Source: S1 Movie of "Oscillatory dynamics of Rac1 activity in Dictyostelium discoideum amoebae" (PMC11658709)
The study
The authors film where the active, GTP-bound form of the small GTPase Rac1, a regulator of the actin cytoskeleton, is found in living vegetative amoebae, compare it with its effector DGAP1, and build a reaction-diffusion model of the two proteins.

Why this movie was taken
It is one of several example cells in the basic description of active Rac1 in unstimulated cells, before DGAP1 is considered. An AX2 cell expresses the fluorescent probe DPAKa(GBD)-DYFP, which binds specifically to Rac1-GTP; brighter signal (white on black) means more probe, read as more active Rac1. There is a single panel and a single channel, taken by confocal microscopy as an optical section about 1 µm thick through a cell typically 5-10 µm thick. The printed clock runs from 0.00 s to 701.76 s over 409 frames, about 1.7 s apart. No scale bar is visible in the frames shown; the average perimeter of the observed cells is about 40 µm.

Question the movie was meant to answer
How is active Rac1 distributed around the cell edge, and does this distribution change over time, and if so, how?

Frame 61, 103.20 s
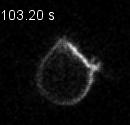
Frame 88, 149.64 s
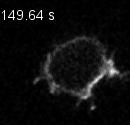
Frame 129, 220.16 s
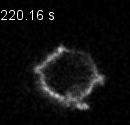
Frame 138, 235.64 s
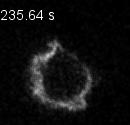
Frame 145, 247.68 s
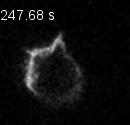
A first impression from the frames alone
Challenger patches repeatedly arise on the far side of the cell from the existing domain. Frames: the 57 s patch is nearly opposite the domain. The patches at 77-90, 149 and 633-653 s, and the new front of 442-479 s, also appear well over a quarter turn away, roughly on the opposite half. They are not scattered uniformly, nor mostly next to the domain. Inference: the system may intermittently excite a two-peak mode. Activator or substrate could be least depleted, or refractoriness most fully recovered, at the point farthest from the current front. Most such patches fail or merge, which would make resets failures of the usual winner-takes-all suppression. Sampling is small and detection is biased, because a patch near the domain is harder to separate from it.

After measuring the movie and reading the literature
Second Rac1 patches appear; far-side preference is unproven
In one amoeba, all five reported second patches of active Rac1 are real and lie over a quarter turn from the main patch, but randomly placed test patches that the same method can detect lie just as far away, so a preference for the far side is not shown.

What cannot be tested here comes first: one optical section of one cell cannot show why a second patch of active Rac1 arises, nor whether it connects to the main domain out of plane.

The cell carries a broad band of active Rac1 that travels round the edge about 3.6 times in 12 minutes, with a median width of 150 degrees. The first reader saw extra patches on the opposite half and proposed that the far side is favoured.

The patches are real. Objective peak detection on a traced edge recovers 5 of 5 named episodes, 111 to 147 degrees from the domain centre, at 1.7-2.9 times the local floor. Two fade in place (57, 79 s), one is absorbed by the front (149 s), one becomes a lasting domain (442 s), and one drifts against the rotation and merges (633 s). Of six further detections, five look like remnants or split-off parts.

The preference is not supported. A broad domain hides anything near it. Synthetic patches placed at uniform angles were almost never recovered within 75 degrees; those recovered had a median offset of 146-153 degrees, against 147 for all 11 real patches and 136.5 for six that look de novo. A surrogate with shuffled domain positions agrees.

Some results lean the other way. S2, a dipole cell, does show an opposite-side excess, so the test can give a positive, but from few and repeated detections. S3 leans the same way (p = 0.12); S7, the other rotating cell, does not, and S5 goes nearer. In 6 of 8 events the main domain was below its median intensity, as competition would predict; this was not tested for significance. A two-peak mode exceeds the one-peak mode in 26 of 409 frames, including 449-473 s within a named event, but in none of the 79, 149 or 633 s events.

The paper reports opposite-side dipoles, a two-maxima intermediate, transitions, noise-driven disorder and larger perimeters in two-domain cells. In the passages read it does not discuss transient second patches in a rotating cell. De novo pseudopodia pointing in all directions and local stochastic Ras excitation are known relatives.

For this cell, masking is enough to explain the far-side pattern. What remains as new is small: transient second patches in a cell classed as a rotating monopole. A weak true bias would need many cells and volume imaging.

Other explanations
1. Intermittent two-peak (m=2) mode with true antipodal preference, 10-15%. For: m=2 exceeds m=1 in 26 of 409 frames, 25 of them in two bouts; the 449-473 s bout is the named 442-479 s event, and one frame falls in the 57 s event. Against: none falls in the 77-90, 149 or 633 s events; the 179-194 s bout involves a remnant; 6% of frames against 88% in S2 and 3% in S7; no angular excess.
2. Counter-propagating arcs as in the oscillating monopole: about 25% for individual events (633, 182 s); can coexist with the best explanation. For: the 633 s patch moves against the rotation and merges; the paper describes oppositely moving sections. Against: the 57 and 79 s patches hardly travel and die.
3. One domain passing in and out of the 1 um section, 15-20%. Not testable without z-stacks. Ring area at births ranges from the 12th to 99th percentile, which does not decide it.
4. Noise or imaging artefact, <5% for the main five: 1.7-2.9 times the floor. Filopodia or ruffles may add to the 149 s event.
5. Substrate depletion or refractory recovery at the farthest point, <10%: no excess there; the lean of births towards a weak domain is its only support.

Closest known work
Nearest: PMC11658709 (source, opened): same probe and cells; reports dipoles, a two-maxima intermediate, size dependence and transitions. Left as new: only that transient second patches occur in a cell classed as a rotating monopole, with their offsets.
PMC2920832 (opened, passages): de novo pseudopodia in regions without recent activity, in all directions; protrusions, not Rac1-GTP.
PMC2581918 (opened, passages): rotation, oscillation, elongation of shape with stochastic switching; no Rac1 birth angles.
PMC6432713 (opened, passages): stochastic local Ras excitation and travelling waves; Ras/PIP3, mostly with latrunculin.
PMC10933043 (opened, passages): review; simultaneous PIP3 domains suppressed through PTEN displaced to the cytoplasm.
PMC8116050, PMC5916526, PMC7563139, PMC6405054 (search listing only): competition versus coexistence of GTPase clusters.

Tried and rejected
First outline method (threshold fill) failed on one-sided frames and was cut by the clock mask; replaced by a circular shortest path. Gap-position calculation crashed and is not used. Domain width at births: no consistent relation (percentiles 2-95). Domain intensity at births leans low but was not tested. S7 times in a check used a wrong frame interval; corrected to 4 s in a check.

